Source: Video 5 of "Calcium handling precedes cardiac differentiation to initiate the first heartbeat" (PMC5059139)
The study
The authors image calcium and contraction in early mouse embryo hearts and, as a culture model, in mouse embryonic stem cells (ESCs) differentiating into cardiomyocytes, and test with drugs which channels and exchangers handle calcium.

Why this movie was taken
It is part of the description of calcium activity in the ESC model, without any stated drug treatment. It shows an embryoid body (EB, a cell aggregate grown from ESCs in hanging drops) at day eight of differentiation according to the caption (the text discusses day 7); which ESC reporter line was used is not stated. The EB is loaded with the calcium dye Cal-520, which is brighter when calcium rises. Single panel: Cal-520 emission in rainbow colours, after subtracting the signal of a resting phase, over a simultaneous DIC image in grey. Confocal imaging, 20x objective, about 10 frames per second, 100 frames; the printed clock runs from 0 to 9 sec. Scale bar 100 µm.

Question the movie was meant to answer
Does calcium change in the cells of an EB at this stage, and if so where, when and in what pattern?

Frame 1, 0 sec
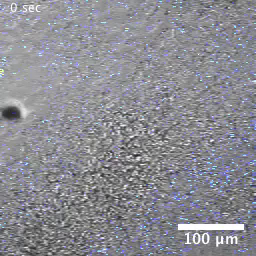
An embryoid body is a mixed cell community: ESCs aggregated in a hanging drop form several lineages, and by about a week some mesodermal cells are usually becoming cardiomyocytes. In such young heart cells, calcium can enter through L-type channels and sodium-calcium exchange, with release from the sarcoplasmic reticulum adding to it; SERCA and the exchanger then bring it down again. Gap junctions can carry depolarisation between neighbours, and calcium binding to troponin triggers contraction once sarcomeres are assembled. The recording asks whether cells here raise calcium spontaneously, and whether they do so alone, each on its own rhythm, or together as a coupled, perhaps beating, tissue. With no drug treatment stated, it can show the pattern but not which channels drive it.

At this moment the tissue is near its calcium baseline. Cal-520 gives only scattered specks far smaller than a cell, most likely detector noise, and no cell-sized region or wavefront stands out, apart from a tiny patch at the left edge that one frame cannot interpret. Because resting signal was subtracted, this means little rise above rest, not an absence of calcium; steadily high cells would be hidden too. DIC shows dense tissue without clear cell borders, so cardiomyocytes cannot yet be identified, and contraction cannot be judged from one frame.

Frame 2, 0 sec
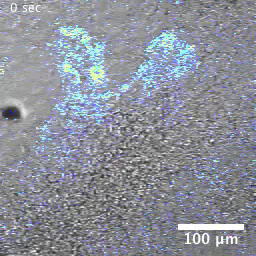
A connected group of cells has raised its calcium together, within about 0.1 sec. Cal-520 now rises in two lobes joined by a strip about a cell wide, with a fainter tail from the broad lobe toward the round dark body, spanning roughly 250 µm, while the surrounding tissue stays near baseline. Calcium or IP3 waves passed from cell to cell travel far more slowly in other tissues, at about 9–23 µm per second in astrocytes (PMC5640625), so they could not cross this distance from one starting point in that time. Electrical spread through gap junctions, opening voltage-gated calcium channels in each cell, is therefore more likely, and the strip could be the conducting bridge between lobes. This fits an early cardiomyocyte network, though no marker confirms identity.

The rise is uneven: a few cell-sized spots are strongest, perhaps from larger transients, more dye or better focus. These two frames do not show where the rise began, or whether it repeats. The thick tissue below the lobes, which carries little Cal-520 signal, shifts by 1–2 µm as the lobes light up. That is a first hint of contraction, but one small shift does not prove it.

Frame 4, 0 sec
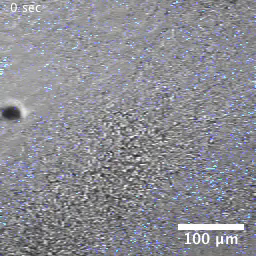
The connected cells have ended their calcium rise: both lobes and the strip joining them fall to baseline within about 0.1 sec, and stay there 0.1 sec later. The last weak signal lies at the outer side of the right lobe and in the tissue beyond it, so these cells may have risen or recovered slightly later. This is a brief shared transient, which supports the electrical-spread explanation over a slow IP3 wave. SERCA and sodium-calcium exchange probably clear the calcium once the membrane repolarises and its channels close, but this recording cannot say how much each contributes.

So fast a fall is surprising: in older cardiomyocytes made from mouse ESCs, a transient stays above half its height for about 0.2 sec (PMC6042741). Weak residual calcium may lie below the display threshold. Movement is a poor explanation for the broad lobe, because its tissue is back in its resting position and still shows no signal.

As the calcium falls, the tissue beyond the right lobe is displaced by about 5 µm toward the lobes, then returns within 0.1 sec. A twitch that pulls on its neighbours would do this, and the few bright specks there probably come from that movement. The left-edge patch persists, so it is not following this transient.

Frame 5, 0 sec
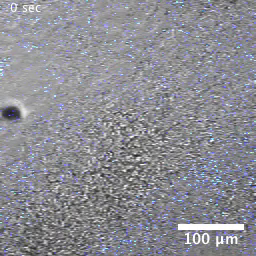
The cells are resting between transients: none visibly raises its calcium again, and both lobes stay near baseline. Voltage-gated channels are probably closed in the repolarised network, with calcium uptake and extrusion balancing any leak, but Cal-520 cannot show membrane voltage.

Tissue about 100 µm below the right lobe, outside the group that fired, carries a denser scatter of weak Cal-520 signal than its surroundings. Individual specks change place from frame to frame, so they are not separate calcium events. The scatter was just as dense before the transient as after it and does not fade, so it is not the slow tail of that transient. Noise is the likelier cause, since it is greater where resting dye is brighter and survives the subtraction. DIC shows the tissue back in its resting position, and one transient cannot yet establish a rhythm.

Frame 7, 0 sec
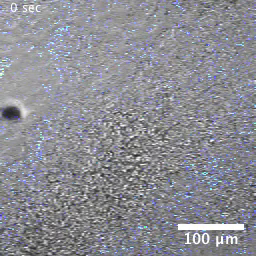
Cells at the outer border of the network have probably begun a second calcium rise, about 0.5 sec after the first. In the latest frame, weak Cal-520 signal gathers into a broken, curved band along the outer edge of the broad lobe and down the tail beside the round dark body, where only thin scatter was present about 0.1 sec earlier. Both places fired in the first transient, and the curve is more organised than random flicker. The band is probably the first calcium entry, as depolarisation opens channels in these cells. A slight shift of dye-loaded tissue could imitate it, but DIC shows the tissue still in its resting position.

The right lobe and the rest of the broad lobe are not rising with it, so if the band is an onset, they are not yet recruited. That would place the start of excitation at, or beyond, the side of the network away from the right lobe. The weak scatter below the right lobe is unchanged, which again fits noise. The left-edge patch shows no clear change.

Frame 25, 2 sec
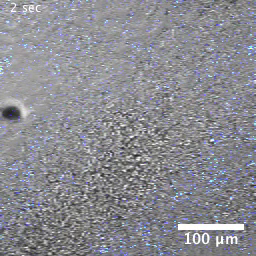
The connected network has fired three more times, about 0.6 sec apart, and is back at rest. The faint band at the network's outer border did lead into the first of these: about 0.1 sec after it, Cal-520 fills the right lobe and the tissue beyond it, while the broad lobe is already weak. The front therefore crossed at least 260 µm in 0.1 sec, or 2.6 mm/sec or more, moving from the outer border of the broad lobe and tail toward and past the right lobe. That fits gap-junctional depolarisation but not an IP3 wave.

The next two transients, at clock 1 sec, rise from rest within one frame, in both lobes and the strip, and are gone one frame later. The return of the same pattern shows that these cells are repeatedly excitable and stay coupled. A pacemaking cell at or beyond the outer border probably triggers each beat. Weak scatter below the right lobe looks alike before and after, favouring noise over a calcium tail.

With each transient, tissue around the lobes shifts by 1–2 µm, and the tissue beyond the right lobe is displaced by a few µm, then all returns. This repetition makes a twitch likely, probably through troponin-bound calcium acting on young sarcomeres.

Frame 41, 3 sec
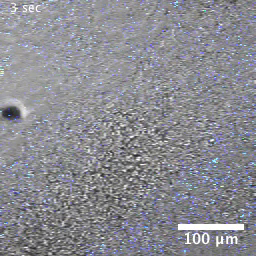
The network has fired three more times and is back at rest, keeping an interval of about 0.6 sec. The rhythm is slightly out of step with the camera, so each beat is caught at a different moment of its spread. In the first, both lobes and the strip are lit together. In the second, only the narrow tail beside the round dark body rises at first; one frame later the signal is strongest in the right lobe and the tissue beyond it. In the third, the broad lobe and tail light up over some 280 µm, with two strong cell-sized spots, while the right lobe is still dark; one frame later they are silent and the tissue beyond the right lobe is bright. Excitation therefore crosses the tissue in the same order each time, as one electrical wave through gap junctions would.

When the wave has reached only the broad lobe and tail, DIC shows almost no movement. One frame later the surrounding tissue shifts by about 2 µm, and the far tissue by about 5 µm, then both return. Calcium before movement fits excitation-contraction coupling, probably as troponin-bound calcium activates young sarcomeres. Movement may add specks to the far signal, but shifts of similar size in other beats come with much weaker signal there, so most of it is probably calcium.

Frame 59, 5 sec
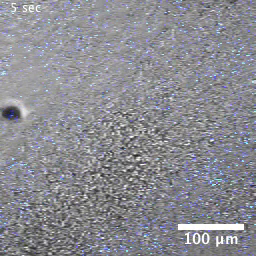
The same connected cells have fired three more times and returned to rest, so the network's layout and rhythm are stable from beat to beat. The first of these beats catches the wave on its way: the broad lobe and tail are lit, but signal along the joining strip stops about halfway, and the right lobe is dark. One frame later the tissue beyond the right lobe lights up. In the next two beats the signal fills the strip and the right lobe as well. The strip therefore behaves as a conducting path from the broad lobe to the right lobe, which favours one wave over two separate pacemakers. Cells in the gap between the lobes stay dark; they are probably non-cardiac, uncoupled or poorly loaded with dye.

In each cell group the transient is again gone one frame later. Since Cal-520 itself needs time to release calcium, part of the decay probably lies below the display threshold rather than the cells clearing everything in 0.1 sec.

As each transient ends, specks appear in tissue beside and below the right lobe while DIC texture shifts and then returns, as a twitch moving dye-loaded tissue would produce. The left-edge patch is unchanged through these beats, so it looks unrelated to the network.

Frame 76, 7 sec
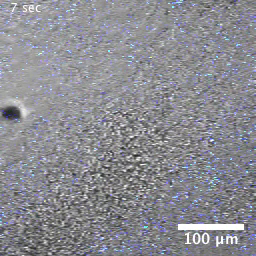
The network has fired three more times and recovered, and the later two beats show excitation crossing the tissue in sequence. In the first, both lobes and the strip are caught lit together. In the next two, Cal-520 first rises only along the outer border of the broad lobe and in the tail beside the round dark body, while the inner part of the lobe, the strip and the right lobe are still dark. About 0.1 sec later the border is nearly silent and cells some 200 µm away, at and beyond the outer side of the right lobe, light up across many cell widths. They are at rest about 0.1 sec after that. The front moves at least 260 µm in 0.1 sec, so about 2.6 mm/sec or faster, which fits gap-junctional depolarisation.

The far group is too broad and strong to be shifting specks alone. While only the border is lit, DIC shows the tissue still at rest; as the far group brightens, the tissue around it is displaced by a few µm, is mostly back 0.1 sec later, and then returns fully. Calcium leading movement supports a brief twitch followed by elastic relaxation, although movement could still distort the subtracted signal in the far group.

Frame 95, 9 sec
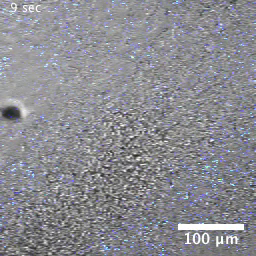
The network has fired three more times at the same interval of about 0.6 sec and has come back to rest, with the same order of activation. In the first and third beats, the broad lobe, mainly its outer part, and the tail raise Cal-520 from rest within about 0.1 sec, with the strip and right lobe still dark. One frame later they keep only scattered traces, while a weaker, arched group roughly 200 µm away lights up along and beyond the outer side of the right lobe. The second beat is caught between these stages: the broad lobe is fading while the right lobe and the tissue next to it are bright, which fills the gap in the sequence. All are near baseline 0.1 sec after the far group lights. Two independent pacemakers should drift apart, so the repeated order favours one electrical wave passing through gap junctions, starting at or entering through the outer border of the broad lobe and tail.

The tissue does not move while only the broad lobe and tail are lit. It is displaced by several µm in places just as the far group brightens, then largely returns within 0.1 sec. Calcium before movement fits excitation-contraction coupling, with troponin switching on young sarcomeres. These cells therefore behave like coupled, beating cardiomyocytes, although their identity, their pacemaker and the channels involved remain inferred.

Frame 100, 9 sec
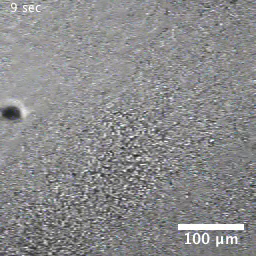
The same network fires one more spontaneous beat, on time and in the same order. From rest, Cal-520 rises within about 0.1 sec across the broad lobe, its narrow tail and the near end of the strip, with two strong cell-sized spots, while the right lobe is still dark. One frame later these cells are silent, while a weaker, patchy group over 200 µm away lights up, then fades to scattered traces. This repeat further supports one gap-junctional wave over independent pacemakers.

DIC shows hardly any tissue movement while only the broad lobe and tail are lit. The tissue then shifts by about 2 µm as the far group brightens and largely returns by the next frame, whereas the round dark body hardly moves. That points to local shortening of tissue rather than drift of the whole field, and fits calcium-triggered contraction.

Finally even the background specks vanish everywhere at once, probably because this frame served as the subtracted rest image, so this is not a further calcium fall. The EB therefore shows repeated, coordinated transients followed by movement; cardiomyocyte identity, and the channels and exchangers involved, still need markers and drugs.

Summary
Excitable cells in this EB fire as one rhythmic, coupled tissue. There are 17 calcium transients between clock 0 and 9 sec, one every 0.58 sec (about 103 per minute), with no missed beats and a beat-to-beat scatter of only about 0.02 sec. Each beat is a wave. Cal-520 rises first at the outer border of the broad lobe and in the tail beside the round dark body, then across the broad lobe and along the strip, then in the right lobe and the tissue beyond it. The front moves at about 2.6 mm/sec or faster, and each place is visibly raised for only about 0.1 sec. Tissue stays still while only the first cells are lit, then shifts by about 2 µm around the lobes and by up to about 5 µm at the far side, and returns within about 0.2 sec.

A spontaneous pacemaker, gap-junctional depolarisation and voltage-gated calcium entry would best explain this speed and repetition. Sarcoplasmic reticulum release may add calcium, with SERCA and sodium-calcium exchange clearing it. Movement following calcium suggests contraction through troponin. Cardiomyocyte identity and these molecules remain inferred.

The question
Yes: calcium changes repeatedly at this stage, without any stated stimulus or drug. The movie answers when clearly: 17 brief transients recur at regular intervals, separated by rest. It answers where well at tissue level, because the same areas light up beat after beat while others stay near baseline, but cell borders and types are unresolved. The pattern is a travelling wave with a constant direction. In nine beats two successive frames catch its start and its far end, and the other beats are caught at stages in between. Ten frames per second sets only a lower limit on speed, and the first cell to fire may lie within the outer border, in the tail, or outside the imaged plane. Steady calcium differences are hidden by the subtraction.

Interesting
1. The rhythm is very steady and always enters from the same side. One dominant pacemaker at or beyond the outer border may drive the network, through HCN current, a calcium clock or both. Regularity and direction are clear over these 10 sec; the mechanism is a guess. Longer recordings with HCN, L-type channel or sodium-calcium exchange blockers would test it.

2. The wave crosses from the broad lobe to the right lobe through a strip about a cell wide, and one beat is caught with the front halfway along it. So narrow a bridge may be a weak point where conduction could fail, though it never did here, and other paths may lie outside the plane. Cutting the strip, blocking gap junctions and staining for cardiac troponin and connexins would show whether it is the only path and what the dark cells beside it are.

3. The visible transient lasts only about 0.1 sec. In older ventricular-like cells from mouse ESCs, transients stay above half height for about 0.2 sec (PMC6042741), and in this study's day-six EB movie single-cell events stay visible for over 1 sec. Movement does not explain the brevity in the broad lobe, whose tissue returns to its resting position without signal. Fast clearance in a rapidly beating tissue is possible, but the display threshold may hide a tail. Faster ratiometric imaging with contraction blocked would give the true decay; SERCA or exchanger inhibition would then show which clears calcium.

